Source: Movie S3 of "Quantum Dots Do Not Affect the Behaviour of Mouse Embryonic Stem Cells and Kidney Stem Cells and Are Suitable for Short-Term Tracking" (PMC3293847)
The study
The authors label mouse embryonic stem cells (ESCs) and mouse kidney-derived stem cells with quantum dots (QDs), fluorescent nanocrystals coated with positively charged peptide, and test whether the dots suit cell tracking.

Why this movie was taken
It follows living QD-labelled ESCs (E14.1a line) in ordinary culture, without the division blocker mitomycin C that was used in a companion movie. Cells in suspension were labelled with 10 nM QDs for 1 h, washed, and plated on a dish. Single panel: grey is the transmitted-light (phase contrast) image; red is QD fluorescence (655 nm dots), not a marker of any cell structure. Confocal time lapse at 37°C and 5% CO2, stated as 24 h with an image every 10 min; the file has only about 55 distinct frames, so the interval shown is unsure. No clock or scale bar is visible in the first and last frames. Added arrows may appear: white marks an ESC the authors point out, green marks MEF cells (fibroblasts), which are not ESCs.

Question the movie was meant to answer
How do the labelled ESCs behave over time, and what happens to the red QD signal in and around them?

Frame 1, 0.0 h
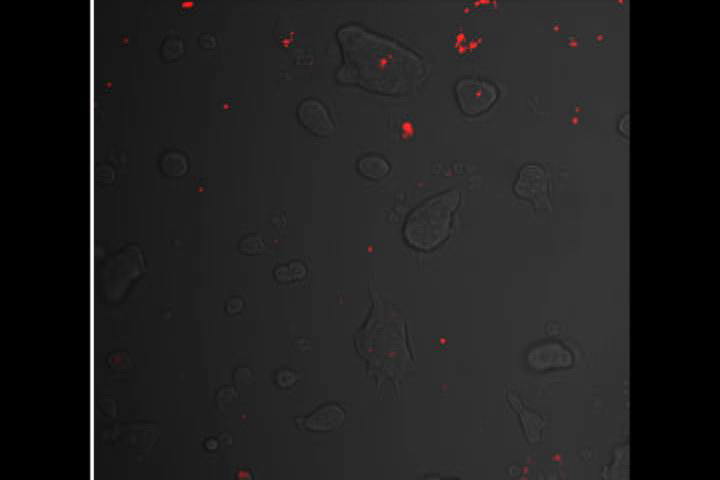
Mouse ESCs are spread sparsely over a dish alongside probable fibroblast feeders, and only some cells carry quantum dots in the focal plane. ESCs are small and divide quickly, often within 10 to 15 hours in culture, and on gelatin or feeders they bind one another through E-cadherin to build tight colonies (PMC1762325). The positively charged peptide on the dots binds the negatively charged cell surface, and in other cells such particles are then taken up by endocytosis and gather in endosomes and lysosomes. A cell cannot make more dots, so each division should share out a fixed supply, and with no mitomycin C division is free to dilute the label. Division need not be the only drain: another mouse ESC line lost most of its 655 nm dots over 72 h even with division blocked and released some into the medium, while fibroblasts kept theirs (PMC2876065).

Many cells are rounded and single, as expected within hours of plating. Others have begun to spread: one broad cell bears spiky protrusions or retraction fibres and may be a MEF. A few cells hold one or several discrete puncta, consistent with vesicles, though a single plane cannot exclude surface-bound dots. Many cells show none. Bright clumps lie where no rounded cell is evident. At least one sits within a faint edge, probably a very thin spread cell, while others may be unbound aggregates or dots left on debris.

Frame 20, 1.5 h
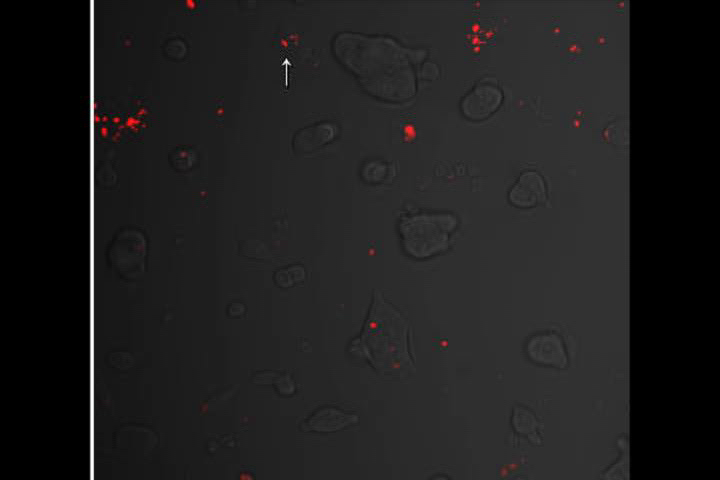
The cells are actively remodelling their edges and carrying the dots with them. The central teardrop-shaped cell, or small cell group, rounds up by 1.0 h and pushes out blunt lobes again by 1.5 h, probably through actomyosin contraction and renewed protrusion; no division is clear.

A dense group of puncta enters from the field edge after 0.2 h and advances steadily, spreading out and rearranging, while most single dots nearby stay put. Loose debris would not drift selectively, so these puncta probably sit in vesicles of a thin, migrating cell with almost no visible outline. The authors' arrow also marks an ESC at one bright clump, whose thin spread edge is only just visible, so unlabelled-looking patches of dish can hold flat, dot-bearing cells; aggregates or debris still fit the stationary single dots.

Elsewhere, the large upper cell loses its puncta while a small round cell and the broad spread cell gain some. Vesicles moving through the confocal plane could explain this without release or uptake.

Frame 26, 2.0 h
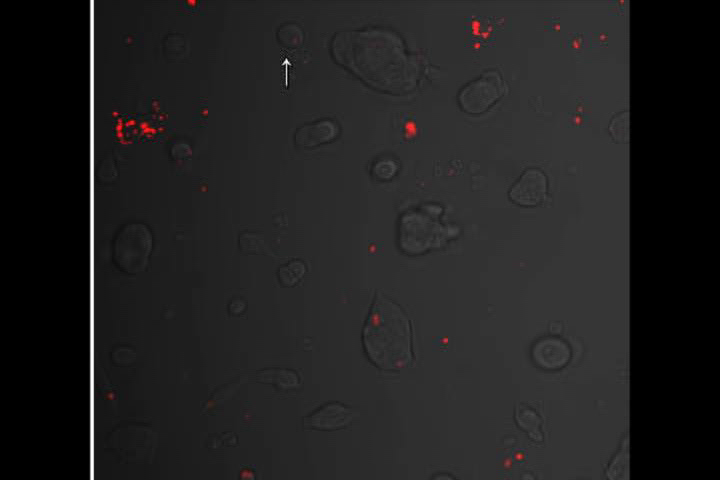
The ESC the authors mark has rounded up. At 1.5 h only its puncta were visible, with almost no cell outline. By 2.0 h a small, distinct sphere sits there and its label is nearly gone from this plane. A flat cell that pulls in and grows taller would lift its vesicles out of the thin optical section, so this probably isn't dot loss. Rounding could precede mitosis, since division isn't blocked here, or simply reflect weakened adhesion; no chromosomes or cleavage furrow are visible to decide.

An angular cell on the opposite side of the field, whose edge punctum of about 1.0 h has left the plane, also rounds, while the central cell or group pushes out larger blunt lobes, suggesting continued cortical contraction and blebbing.

The migrating group of puncta advances farther and rearranges around a dot-poor gap, possibly the nucleus, which strengthens the idea of vesicles in a thin cell. The broad spread cell keeps its puncta as its outline smooths.

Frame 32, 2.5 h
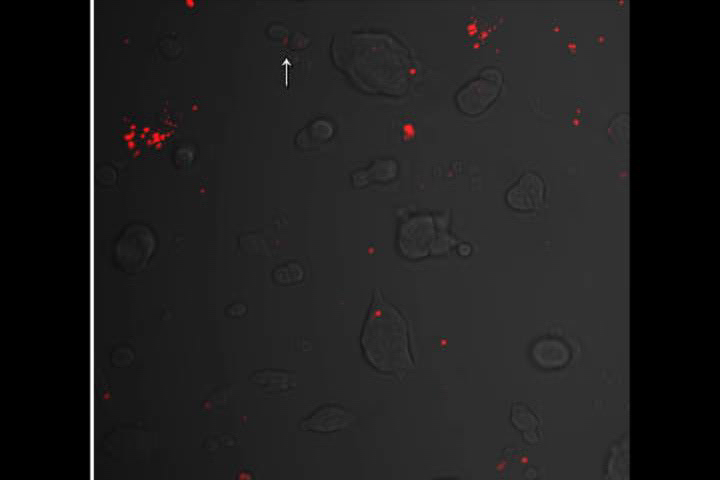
The marked ESC has probably divided: the sphere of 2.0 h is replaced by two smaller, similar-sized rounded bodies side by side. That favours mitotic rounding over simple loss of adhesion. Each body carries only faint puncta, as expected if endocytosed dots are shared out with the cytoplasm, though one plane cannot show whether the split is equal. No furrow or chromosomes were seen, so fragmentation remains possible.

A small, round, unlabelled cell near the centre becomes dumbbell-shaped with unequal lobes, which could be division or a large bleb. The neighbouring central mass now shows an internal boundary, favouring a cell group, and a small sphere beside it is probably a bleb.

The migrating vesicle group keeps advancing and now nearly touches a small round cell, with no visible transfer. One single dot ahead shifts toward the group, so not all single dots are stationary; the cell may be drawing it in. The large upper cell regains an edge punctum, probably through focal-plane movement, although uptake is possible.

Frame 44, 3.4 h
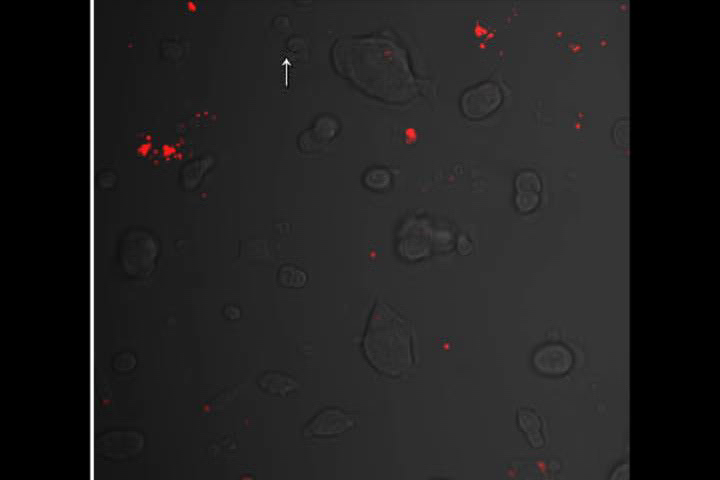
One cell on the side of the field opposite the migrating vesicle group has probably divided. Its heart-shaped body becomes bilobed by 3.0 h, then forms two similar, closely apposed spheres by 3.4 h. The original notch means a pair of cells rounding up remains possible. The faint puncta seen at 3.0 h are gone from this plane, so label sharing can't be judged. The marked ESC's two bodies persist slightly farther apart, which fits daughter cells, though neither now shows clear label.

The earlier dumbbell cell pulls its smaller lobe back and becomes a single oval, so that was probably blebbing rather than division. The sphere beside the central mass stands apart at 3.0 h, but by 3.4 h the mass has pushed a thick arm, raised out of the focal plane, right up to it. The two may have stayed linked above the plane, or the mass is reaching out to a separate small body.

The migrating group advances only slightly. Its larger vesicles gather into two clumps flanking a gap, perhaps perinuclear, while smaller puncta lie ahead. The neighbouring cell turns teardrop-shaped but gains no visible dots. Bright puncta fade from both broad cells, probably through focal shifts, although release is possible.

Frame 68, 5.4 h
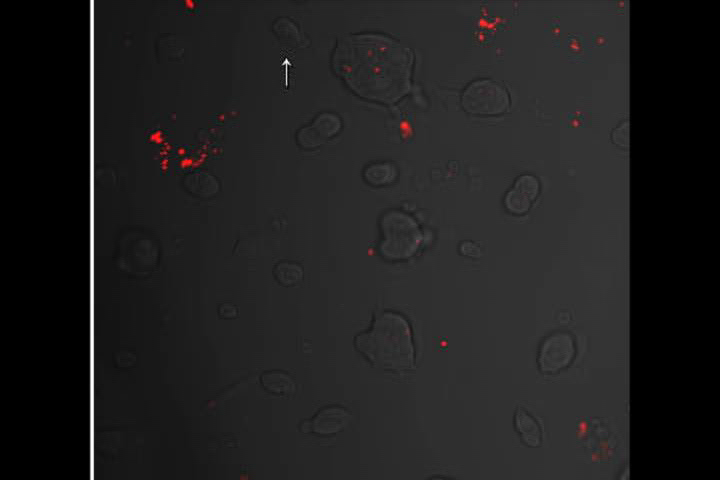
The marked ESC's two bodies move back together, touching by 4.4 h and forming one oval outline by 5.0 h, with puncta briefly visible. Daughters re-adhering, perhaps through E-cadherin, would fit, but so would a bleb or incomplete division being reversed, so my earlier division call is now less secure. The opposite pair stays together, and its puncta come and go, consistent with vesicles crossing the focal plane.

The central group's raised arm still spans to the small sphere at 4.4 h, then is withdrawn by 5.4 h, leaving a separate body: probably a torn-off fragment or a cell that lost contact.

The migrating cell's vesicles rearrange into an arc of strings and clumps, perhaps around its nucleus along microtubules. It touches its neighbour, which still gains no clear label. A second labelled cell, with puncta around a granular body, moves in near the field edge. The large upper cell extends a process to an isolated dot clump and tugs it: by 5.4 h the clump has shifted toward the cell while other lone dots hold still, so the process is probably attached. The cell also shows more puncta; uptake is possible, but its puncta were already fluctuating.

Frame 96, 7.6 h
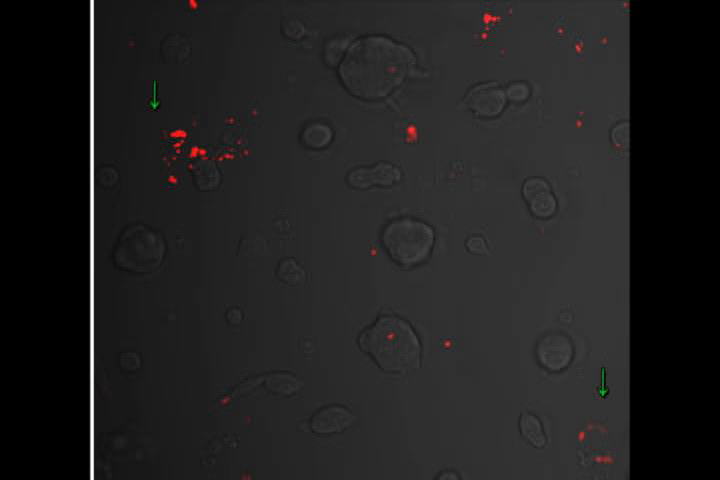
The authors now mark both strongly labelled migrating cells as MEFs, confirming that the moving puncta belong to thin, barely visible cells and making my earlier suggestion that the broad, spiky cell is a MEF less likely. The first MEF keeps sorting its vesicles into shifting clumps but advances little, while the second gathers its puncta into an arc around a gap, probably perinuclear. The small neighbour touching the first MEF shows no convincing gain in label. These fibroblasts could have taken up dots during labelling in suspension or later from released material; the movie doesn't show which.

The central group loses its blebs and becomes compact and smooth, as expected if cell contacts tighten. One upper pair merges into a single round outline, perhaps by compaction or stacking. The small cell that earlier reversed its dumbbell shape elongates again into two similar lobes, so division is possible but unproven.

The large upper cell pushes out a broad lobe and pulls the isolated dot clump still closer by 6.2 h, in all about a third of a rounded ESC's diameter. By 7.1 h the clump has slipped back to its old place, though the thin process still points at it. The pull was evidently too weak, or the clump too firmly stuck, for the cell to collect it.

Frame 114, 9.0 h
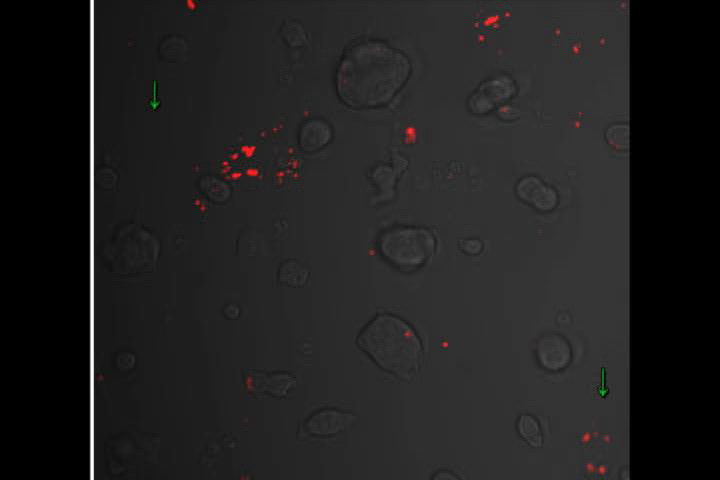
The first MEF resumes migrating, carrying its dots forward past the small neighbour toward the next round cell. Its brightest vesicles move up behind a dot-poor gap, probably the nucleus, while smaller puncta lie ahead and a few trail behind. Faint puncta now overlie the neighbour at 8.6 and 9.0 h. Transfer is possible, but MEF cytoplasm passing over or under it would look the same, and a small round cell in that position already held a punctum at 1.0 to 1.5 h, before the MEF arrived, so these may be its own dots. The second MEF stays put, its puncta still ringing a gap.

Near the lower edge, an elongated cell shortens its long process, and the dots at the tip come in with it, so they are attached to or inside the cell rather than stuck to the dish.

The central dumbbell cell rounds by 8.1 h, then elongates and turns irregular with thin protrusions by 9.0 h, so the possible division I noted at 7.6 h now looks like another reversible shape change. The large upper cell retracts its side lobe and smooths, probably through cortical contraction.

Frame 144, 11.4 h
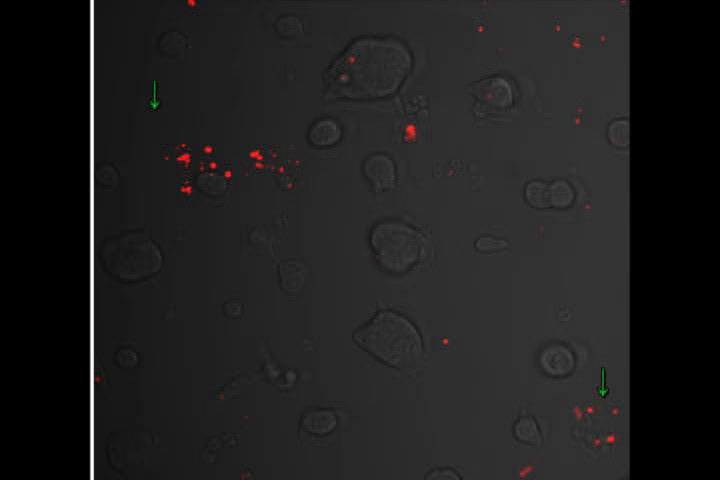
The first MEF's bright vesicles reverse, moving back past the small neighbour it had overtaken. From 10.6 h they split into two separated clusters, with several large puncta lagging. A fibroblast repolarising and stretching would do this, but division or two overlapping cells are possible because its outline is invisible. Faint puncta stay within the neighbour's outline through 11.0 h while the MEF's vesicles shift around it, then fade by 11.4 h, so they may belong to the neighbour. Near the upper edge, another group of puncta moves out of the field, and from 10.0 h a third labelled cell edges in below the second MEF.

The central body meets a dot that had lain still on the dish beside it for 9 h. At 9.5 h the dot has jumped onto the body's margin, dimmer, and from 10.0 h it is gone from the dish. Binding and pick-up by the ESCs is the likeliest reading, though uptake itself isn't seen.

The large upper cell gathers clearer puncta around a small round inclusion from 9.8 h, perhaps a large endosome, vacuole or engulfed fragment. Small bodies bud off its underside by 10.0 h, probably shed blebs. Nearby, the isolated clump dims to about a third and recovers by 11.4 h, so local fading can be reversible.

The elongated lower cell rounds by 10.6 h, then appears lobed by 11.4 h. Its process re-extends and carries the tip dots outward again.

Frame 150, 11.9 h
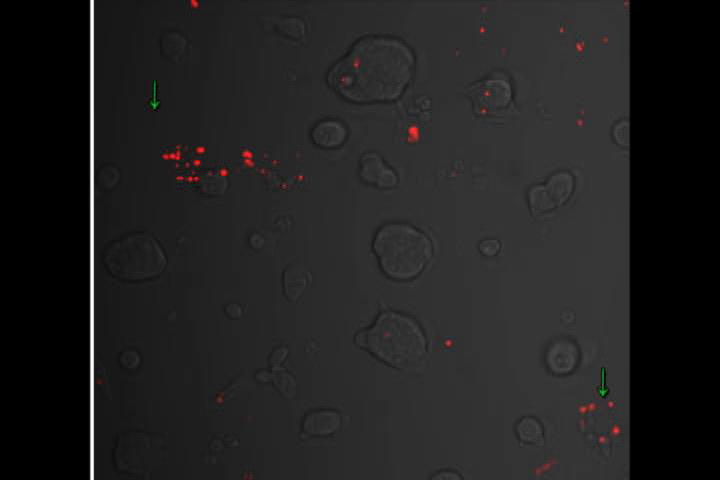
The first MEF continues backing away from the round cells, and both of its vesicle clusters move together: the gap between them stays about the same while fainter puncta lag behind. Separating daughters would normally widen that gap, so this favours one stretched cell with a slow-releasing tail, although two overlapping fibroblasts remain possible. Its leading clumps loosen into rows of smaller puncta, probably vesicles spreading through thin cytoplasm. The small neighbour gains no clear label.

The large upper cell rounds out its pointed side, probably as cortical tension redistributes, and its inclusion and puncta stay with it, consistent with internalised dots. The spiky cell beside it shows clearer puncta, as a focal shift or uptake could.

The central dumbbell cell becomes bilobed again, but its earlier reversals make division uncertain. The opposite pair stays joined while one partner flattens. The lower cell's small bodies now look connected as lobes of one cell, which points to blebbing rather than fragmentation, and its thin process still runs out to a tip that holds the dots.

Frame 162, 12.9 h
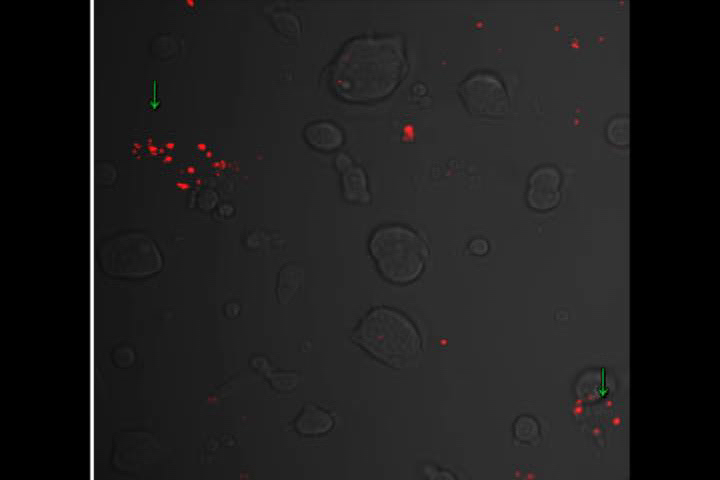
The first MEF is pulling in its tail: its rear vesicles catch up as the front ones keep moving, so the whole label now spans a shorter length. Its two clusters merge into one loose field, which fits the single stretched cell I favoured over separating daughters.

The small neighbour it leaves behind blebs violently, becoming a knot of granular bodies by 12.4 h and then a sphere with smaller fragments beside it. Apoptosis is possible, but the central dumbbell cell and the lower strand also bleb at 12.4 h and then draw into elongated forms, so blebbing here need not mean death. The neighbour still shows no clear label.

A round cell moves against the second MEF, and faint puncta now overlie its edge. Overlap with the MEF's thin cytoplasm explains this as well as transfer does.

The spiky cell smooths its edge and loses its visible puncta after 12.4 h, probably by focal shift, weakening the uptake reading. The opposite pair rounds into two even lobes, suggesting its flattened partner has contracted again.

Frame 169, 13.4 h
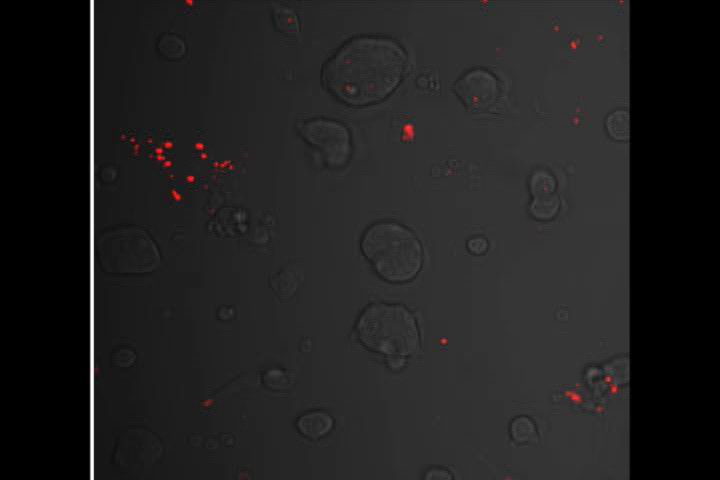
Two previously separate cells, the smooth upper cell and the often-blebbing central dumbbell cell, now make broad contact. They overlap by 13.3 h and share one curved outline by 13.4 h. E-cadherin adhesion could begin a colony this way, but fusion or simple overlap can't be excluded.

The small neighbour of the first MEF elongates, then breaks again into a granular, multi-lobed knot with fragments. This strengthens the case for apoptosis, although it has recovered its shape before. The round cell against the second MEF also becomes lobed and granular as the MEF's puncta shift around it; overlap could still explain shared signal.

The first MEF sends small vesicles farther ahead while its rear ones barely move, so its tail retraction has paused. The opposite pair's waist deepens, as in late division or loosening contact. The lower cell rounds up but leaves a thin fibre running toward its tip dots, so those dots may still be tethered. The spiky cell regains a punctum, again favouring focal shifts over lasting loss.

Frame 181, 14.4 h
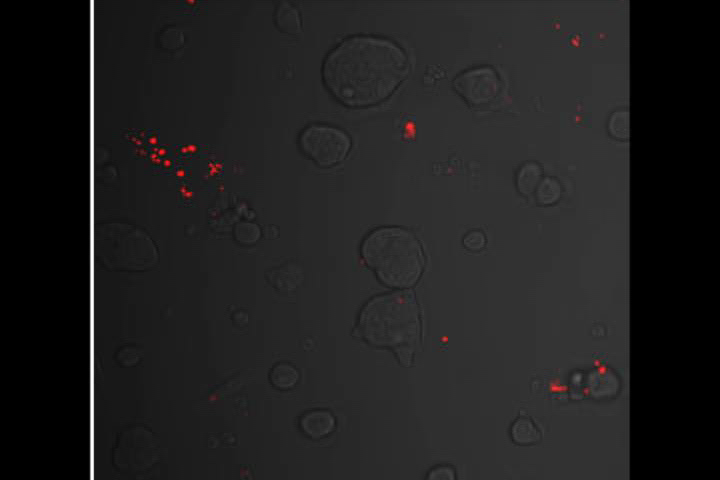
Two of the larger central cells or small groups make contact, possibly an early step toward a colony. The lower one moves toward its neighbour and meets it at a narrow point by 14.4 h, with a faint punctum near the junction. E-cadherin adhesion is probable, but touching alone doesn't prove it. The smooth upper cell and the former dumbbell cell go further: by 14.4 h they form one rounded body with no visible boundary, which fits compaction, engulfment or fusion.

A smooth sphere now sits against the first MEF's granular neighbour. It may be the small adjacent body seen at 13.4 h, or a surviving part of that cell, so apoptosis remains unproven. The round cell beside the second MEF also smooths, and puncta lie along its upper edge; uptake or overlying MEF cytoplasm could explain them.

The lower cell becomes fully round. Its fibre persists with the dots still at the far end, but its near end stops just short of the cell in this plane, so the dots sit on a process that is either out of focus at its base or has come away.

The opposite pair pivots side by side but stays in contact. The large upper cell's puncta vanish although its inclusion remains, probably through focal movement. The first MEF stays in place, its vesicles only rearranging.

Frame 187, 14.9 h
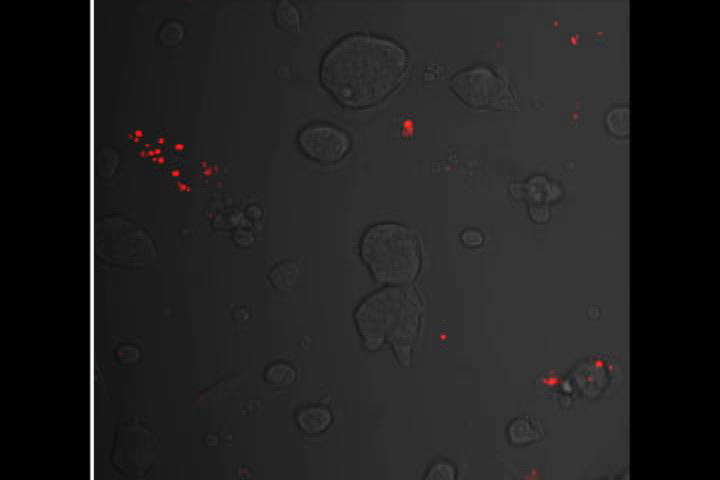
The opposite pair abruptly becomes four unequal lobes around a shared centre. Vigorous cortical blebbing or early apoptosis seems likeliest. A second division, about 11.5 h after the first suspected one, would fit ESC timing, but no furrow is visible. The lobes show no label, so dilution can't be judged.

The smooth sphere beside the first MEF's granular neighbour gives way to a cluster of smaller spheres. This strengthens the apoptosis reading, though extreme blebbing remains possible, and the cluster carries only one faint punctum, at its edge.

The two central cells or groups widen their narrow contact, consistent with growing adhesion, while the lower one opens a deep notch between two blunt projections, probably through uneven protrusion.

Beside the second MEF, the round cell now has a punctum well inside its outline as well as at its edge. That makes uptake more plausible, but overlying MEF cytoplasm could still explain it. The first MEF's vesicles shift only slightly forward.

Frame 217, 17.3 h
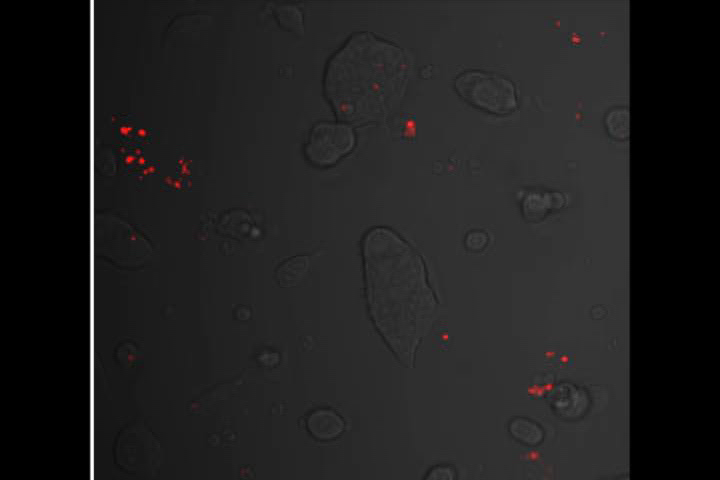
The two central cells or groups have merged into one body, probably by E-cadherin-driven compaction. Their waist shrinks by 16.1 h, and from 16.5 h they share one outline that smooths into a spindle. Internal boundaries aren't visible, so fusion remains possible.

The large upper cell also meets the oval cell below it by 16.9 h, drawing down toward the contact. Several puncta reappear inside it as its outline softens; flattening into the focal plane would explain this better than sudden uptake.

Beside the second MEF, two bright puncta move away from the round cell and end up outside it, and its internal punctum is gone. This weakens the uptake reading I favoured at 14.9 h: those dots probably belonged to overlying MEF cytoplasm.

The first MEF resumes backing away from its neighbour, its rear vesicles following. The granular neighbour reshapes into an angular body, then turns granular again, so death remains unproven. The opposite pair's four lobes keep changing, favouring blebbing over a second division.

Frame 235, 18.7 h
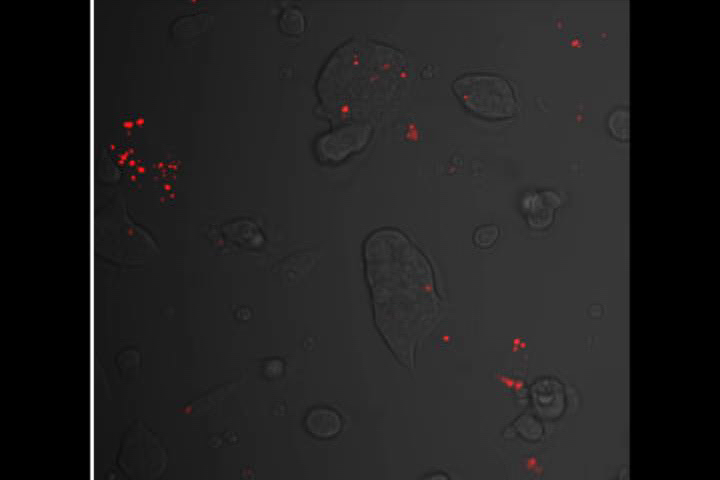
The second MEF moves off, carrying its dots toward the central body, and the round granular cell beside it travels the same way, probably towed or crawling on the thin MEF cytoplasm. The puncta stay outside that round cell, further weakening the uptake reading. The oval cell below breaks into three lobes by 17.8 h, then partly recombines and touches the round cell by 18.7 h: blebbing, not clear division.

The large upper cell flattens as its outline fades, and more puncta appear and shift within it, fitting vesicles carried through the focal plane. The smaller cell beneath elongates along its underside, so their contact persists.

The merged central body smooths its notched flank and shows an internal punctum at 18.7 h. The isolated dot nearby hasn't moved, so it isn't the source; a focal shift is likelier than uptake.

The first MEF stays nearly in place while its trailing vesicles scatter. A spread cell beside it, still holding its punctum, extends a point toward it.

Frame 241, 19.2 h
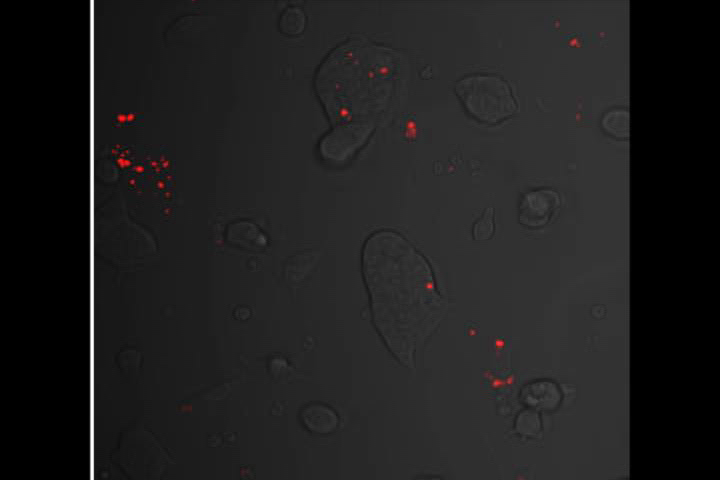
The second MEF keeps migrating and may be collecting dots from the dish. Its puncta advance toward the central body while the round cell trails behind them, and the isolated dot that sat still beside that body disappears as a similar dot appears nearer the MEF. A thin leading edge binding that dot and pulling it rearward would explain this. It could also be one dot leaving the focal plane and a MEF vesicle entering it.

The first MEF backs away slightly, its vesicle clusters shifting together. Its granular neighbour is again a smooth oval with one bright body, which weakens the apoptosis reading.

The opposite pair's lobes draw into one rounded outline with internal bodies, again favouring reversible blebbing or compaction over division. The small cell beside it extends a process.

The large upper cell and its partner now share an almost continuous outline, as strengthening adhesion would produce. The central body keeps its punctum, while the spiky and left spread cells lose theirs from this plane.

